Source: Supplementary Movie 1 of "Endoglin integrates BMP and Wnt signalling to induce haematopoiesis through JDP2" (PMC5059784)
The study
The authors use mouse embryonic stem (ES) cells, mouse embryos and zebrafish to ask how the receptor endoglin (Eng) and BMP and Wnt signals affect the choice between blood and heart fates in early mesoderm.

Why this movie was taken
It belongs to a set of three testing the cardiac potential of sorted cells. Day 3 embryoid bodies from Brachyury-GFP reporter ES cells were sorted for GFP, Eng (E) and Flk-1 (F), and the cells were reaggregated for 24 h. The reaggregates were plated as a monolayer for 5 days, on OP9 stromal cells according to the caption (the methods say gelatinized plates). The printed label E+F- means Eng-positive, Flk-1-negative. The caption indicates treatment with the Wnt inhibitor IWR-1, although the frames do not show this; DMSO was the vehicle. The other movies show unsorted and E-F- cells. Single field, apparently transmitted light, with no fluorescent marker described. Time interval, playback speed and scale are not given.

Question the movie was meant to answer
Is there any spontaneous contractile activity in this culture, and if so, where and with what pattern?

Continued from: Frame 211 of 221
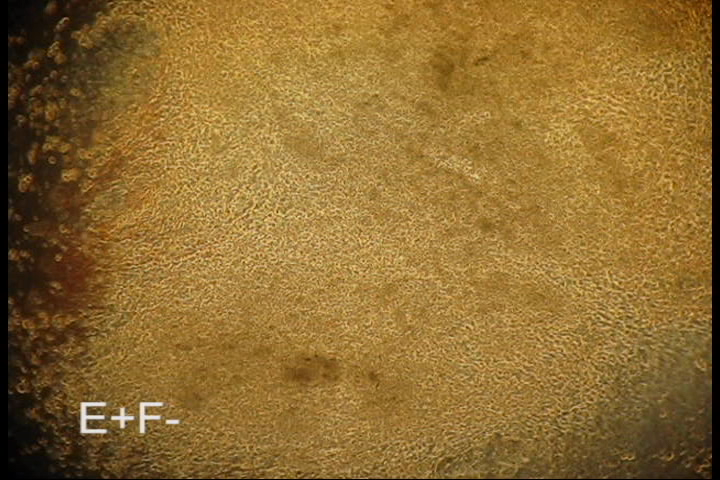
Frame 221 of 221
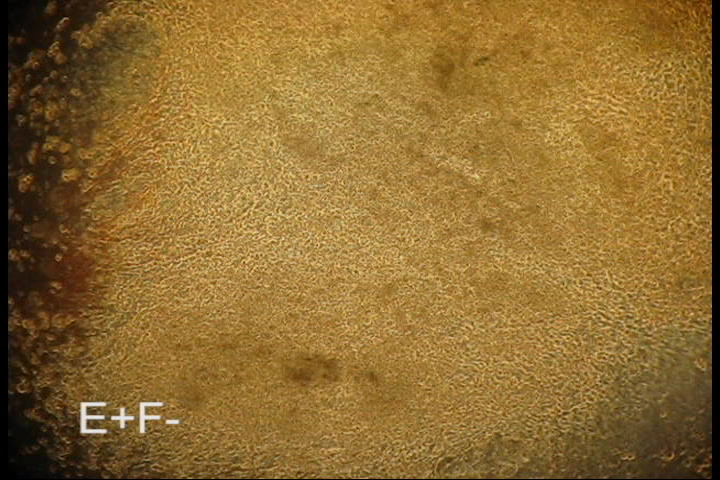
The movie ends on one more beat. The far end of the lower band shortens near frame 214, the area between the shaded margin and the upper patch is most contracted near 217, and the tissue around the small cluster near 218 to 219. By frame 221 both have begun to recoil, with the shadow beneath the cluster more than half gone, so most of the release is recorded. The site away from the margin has not yet contracted again.

This is the thirteenth beat of the two main areas. They have kept an interval of about 17.5 frames with the same order and nearly the same strength throughout, which establishes regular spontaneous contraction over several parts of this sheet. Some descendants of Eng-positive, Flk-1-negative cells have therefore become working, probably coupled, cardiomyocytes, unless the feeder cells contributed. The rounded marginal cells, the upper patch and much of the surrounding sheet do not contract. This field alone cannot show whether endoglin status or IWR-1 produced the outcome.

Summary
Endoglin-positive, Flk-1-negative descendants form a packed sheet with aligned streams, a few denser patches and rounded cells along one margin. Parts of the sheet beat throughout the movie, as expected of heart muscle that depolarises spontaneously, admits calcium, shortens its sarcomeres and relaxes.

Two areas contract most strongly: a broad one between the shaded margin and the upper patch, and a band beneath the lower patch and its small dense cluster. Each beats 13 times, about every 17.5 frames. The area by the margin peaks near frames 8, 25, 43, 60, 78, 95, 112, 130, 147, 165, 182, 200 and 217, and the cluster's surroundings one or two frames later. At the peak they lose about 4% and 3% of their area, and each stays shortened for only about three frames. A weaker site on the side away from the margin follows about seven frames after the area by the margin, near 15, 32, 50 and so on to 207.

The lower patch is carried toward the cluster on each beat. The rounded marginal cells, aligned stream and upper patch show no beat. A sideways slide of the whole field between frames 11 and 20 is movement of the dish or camera.

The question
Yes. The culture contracts spontaneously and regularly, at several sites that move about a third of the field. The same beat-to-beat interval and fixed order point to coupled tissue. Contraction travels down the area by the margin, along the far side toward the lower band, and through that band toward the margin.

Beats per minute cannot be given without the frame interval; at 25 to 30 frames per second in real time it would be about 85 to 105. In the companion movies, the unsorted field shows no comparable rhythm. The Eng-negative, Flk-1-negative field has none at this rate or strength, but one area shows a faint shrinkage of under 1%, recurring about every 50 frames, which could be very weak, slow contraction. Strong beating is thus seen only in this field, but one field per group cannot show that endoglin status caused it, and no vehicle-treated match is available to judge IWR-1.

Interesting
1. The beats arise mainly in flat, ordinary-looking sheet, and only one of the two main areas lies by a dense patch. Cardiac differentiation therefore does not seem to need a visible clump. The locations are certain, the identity of each cell is not. Staining for cardiac troponin T and α-actinin in the mapped areas would test it, and lineage-tagging the sorted cells would exclude stroma.

2. Activation along the far side and through the lower band takes more than one beat interval in sequence. Slow conduction from one pacemaker could do this, or a wave that circulates; spontaneous re-entry is known in rat cardiomyocyte monolayers [PMC4452796]. The order is well supported, the mechanism a guess. Calcium or voltage imaging would show the route, and a gap-junction blocker or a cut between the areas should break the lock. Blebbistatin should stop movement while leaving calcium transients.

3. Rounded, refractile cells collect along the shaded margin, creeping slowly without beating. They are probably dying or detached; blood-like cells are less likely, since Flk-1-negative cells made no blood colonies in other work [PMC4571086]. Their identity is very uncertain. Viability dye, CD41 and CD45 staining and colony assays would identify them.

